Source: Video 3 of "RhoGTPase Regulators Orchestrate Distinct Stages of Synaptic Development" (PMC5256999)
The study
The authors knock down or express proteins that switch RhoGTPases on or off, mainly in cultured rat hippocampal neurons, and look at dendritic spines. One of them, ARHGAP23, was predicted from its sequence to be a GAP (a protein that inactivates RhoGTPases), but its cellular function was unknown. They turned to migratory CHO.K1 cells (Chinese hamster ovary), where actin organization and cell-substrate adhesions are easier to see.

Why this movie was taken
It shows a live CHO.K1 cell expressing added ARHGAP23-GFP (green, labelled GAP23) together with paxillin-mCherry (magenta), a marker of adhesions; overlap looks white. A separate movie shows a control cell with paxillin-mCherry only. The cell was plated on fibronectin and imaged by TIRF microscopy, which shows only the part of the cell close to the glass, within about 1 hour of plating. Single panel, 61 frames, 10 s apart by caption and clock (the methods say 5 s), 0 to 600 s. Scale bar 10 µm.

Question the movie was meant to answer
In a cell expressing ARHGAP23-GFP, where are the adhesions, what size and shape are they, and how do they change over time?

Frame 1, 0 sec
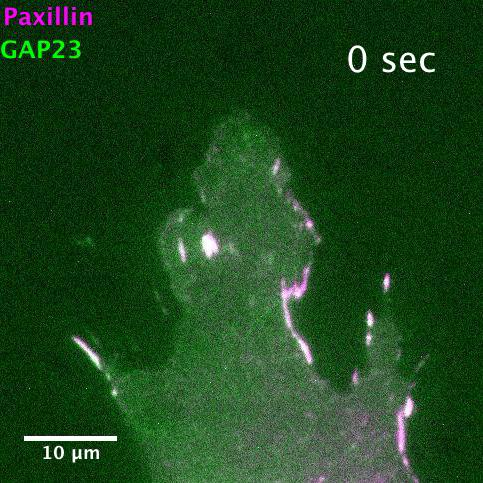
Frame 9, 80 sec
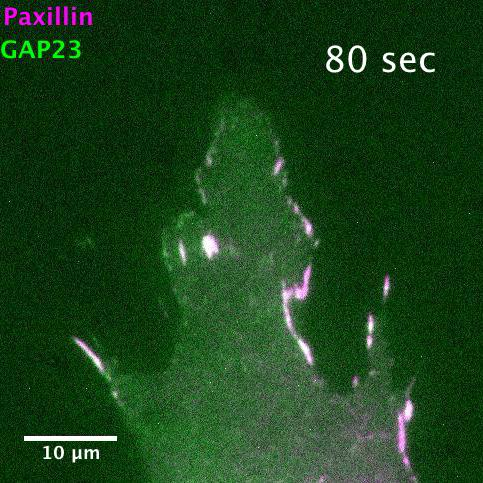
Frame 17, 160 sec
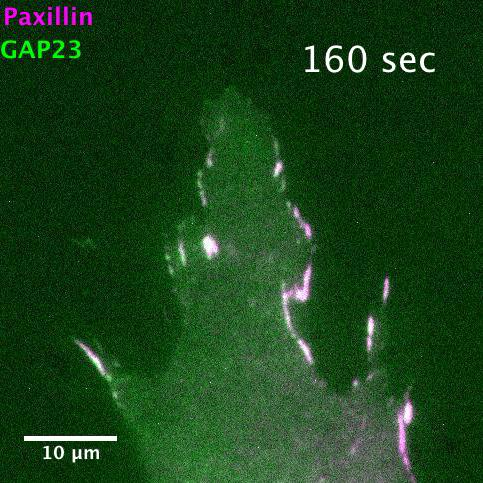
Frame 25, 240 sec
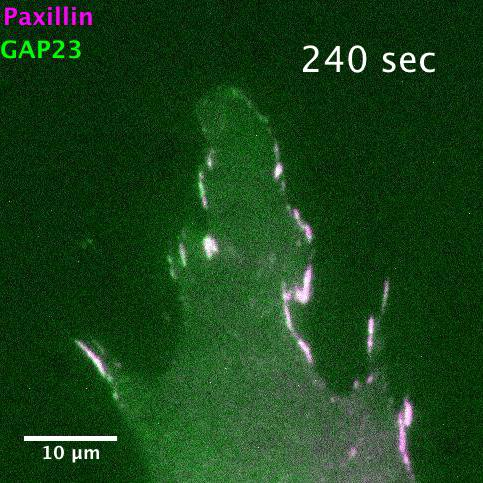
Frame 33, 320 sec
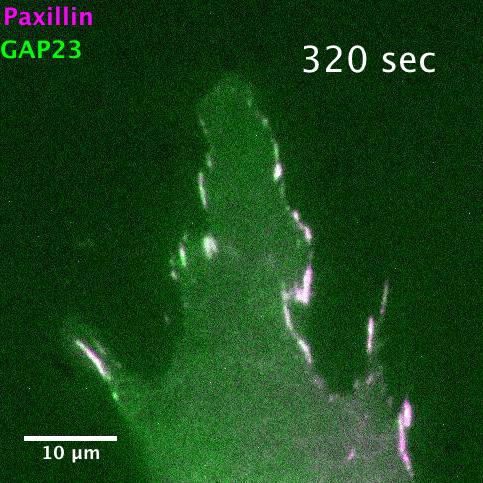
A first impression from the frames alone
ARHGAP23 outlasts paxillin in a plaque that dissolves without moving. Seen: the plaque starts rich in both markers, stays in place, loses most of its paxillin and becomes relatively ARHGAP23-rich before ARHGAP23 also declines. The upper part of the right-flank chain gains paxillin over the same minutes, so uniform mCherry bleaching cannot explain the loss. Known: adhesion proteins can leave a disassembling adhesion in sequence. Inference: ARHGAP23 may bind a longer-lived layer (integrin, actin or membrane) or help lower local Rho activity and tension. It could also simply be left over, since ARHGAP23-bearing flank adhesions grow.

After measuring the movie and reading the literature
ARHGAP23 fades slower than paxillin in one adhesion
In one cell, one large adhesion that fades in place loses paxillin and the added protein ARHGAP23 at the same rate for four minutes and then loses paxillin faster, but about two fifths of that late colour shift is shared with adhesions that are not fading.

The tests that would decide the cause cannot be run here: no raw intensities, fluorophore swap, GFP-only control or GAP-dead ARHGAP23 exist, and the control movie lacks ARHGAP23. What follows is one plaque in one cell.

A compact adhesion in a retracting side lobe fades where it stands; its centre moves by about a pixel or less. This is disassembly rather than sliding. Paxillin is clipped at first, so I used a fit without clipped pixels (paxillin 0.37, ARHGAP23 0.60 of the start) and separately the unclipped pixels (0.26 and 0.42; ratio fold 0.61, interval 0.54-0.68). The first reader's endpoint is real.

The course is not a simple lag. For four minutes both proteins leave at the same rate (-0.048 and -0.054 per minute), and the ratio is still 0.99 at frames 21-26. Only then does paxillin leave faster. Over similar minutes ARHGAP23-GFP near the glass rises by about a quarter across the cell body, and cytoplasm ends greener by 0.55-0.76.

I measured 14 sites. Among eight adhesions that do not fade, six shift green, with a median of 0.81. The flank chain cited against bleaching doubles its paxillin yet gains more ARHGAP23. That shared shift is 41% of the plaque's; the rest is a modest excess, about 1.3-fold. Only two of six fading sites, the plaque and one small spot, lie clearly below every non-fading site. A dim fan beside the plaque loses both proteins equally (0.97), and a retracting spike tip loses both almost completely (0.02 and 0.04). Pixels binned by combined loss show no greener residue at other fading sites.

Other measurements count against a shared cause. Two stable adhesions do not shift (0.98, 1.07), two others shifted before the GFP rise, and adhesion GFP changed little at most sites during it. The correction is therefore approximate.

In the control cell 54 of 126 paxillin peaks fade below half, some by moving, so fading needs no added ARHGAP23.

The source paper reports larger, elongated adhesions and fixed-cell puncta sizes, with no disassembly kinetics. Proteins outlasting paxillin during disassembly are known for FAK, vinculin and kindlin-2 after Rho-kinase inhibition, and ARHGAP21/23 are already tied to adhesion dynamics. What is left as new is the identity of the protein, in a single plaque.

Seen: a stationary fading adhesion with a late relative excess of ARHGAP23. Untested: whether it binds a longer-lived layer, refills from a greener cytoplasm, or helps disassembly. My estimate for the first is about 30%.

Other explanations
1) Sequential departure, ARHGAP23 held on a longer-lived layer. FOR: late slopes differ; plaque 0.61 and spot 0.44 lie below all 8 non-fading sites. AGAINST: equal loss for four minutes; fan beside the plaque 0.97; spike tip loses both nearly together (0.02 and 0.04; its ratio is unreliable). About 30%. 2) Fluorophore or optical effect only (mCherry bleaching, focus, TIRF angle). FOR: body mCherry falls about 20%, near-glass GFP rises about 25%; the control cell body falls about 15%. AGAINST: left spike and right spike body keep their ratio, flank paxillin doubles. About 20%. 3) Adhesions refilling from a greener cytosol (ARHGAP23-GFP influx or new protein). FOR: plaque 0.55-0.61 is near the cytosol folds 0.55-0.76, front 0.55. AGAINST: two stable adhesions do not follow, and adhesion GFP barely rises with body GFP. About 30%. 4) Residual membrane or cytosol signal under a vanished plaque. AGAINST: the result holds with four local background windows. About 10%. 5) ARHGAP23 driving disassembly: untested; it also accumulates in growing adhesions. About 10%.

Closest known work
Nearest opened: PMC3767655 (passages). Eight GFP-tagged adhesion proteins leave at different rates after Rho-kinase inhibition: zyxin/VASP tau 7-8 min, talin/paxillin/ILK about 16 min, FAK/vinculin/kindlin-2 25-28 min. Same: some components outlast paxillin in disassembling adhesions. Differs: drug-induced, HeLa, no RhoGAP. PMC4894969 (passages opened): Prickle1 with Arhgap21/23 at the lateral cortex inhibits RhoA; Prickle1 loss makes adhesions less dynamic, with similar adhesion phenotypes after Arhgap21/23 loss. Same: ARHGAP23 tied to adhesion dynamics. Differs: ARHGAP23 shown by antibody at cortex, no within-adhesion kinetics. PMC6639384 (abstract only): adhesion proteins differ in residence. PMC11112125 (abstract only): RhoGAP DLC1 and adhesion turnover. Left as new: only that the RhoGAP may be ARHGAP23, in one plaque.

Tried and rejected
Drift: rejected. Clipping as whole cause: rejected, the shift survives in unclipped pixels and the fit. Background window: shift stable, 0.56-0.58. Overlay cross-talk: caption colours are pure. Uniform bleaching alone: rejected by two stable adhesions with constant ratio. Pixel binning by paxillin loss made fading sites look greener but selects on the numerator; binning by combined loss removed the trend outside the plaque (0.79-0.93 in every bin). The a check site list also defines fading by paxillin, so it leans towards the claim. Own earlier reading corrected: I had put most of the late shift down to the cell; a check gives about 41%. Control script in a check returned nothing; rerun as a check.

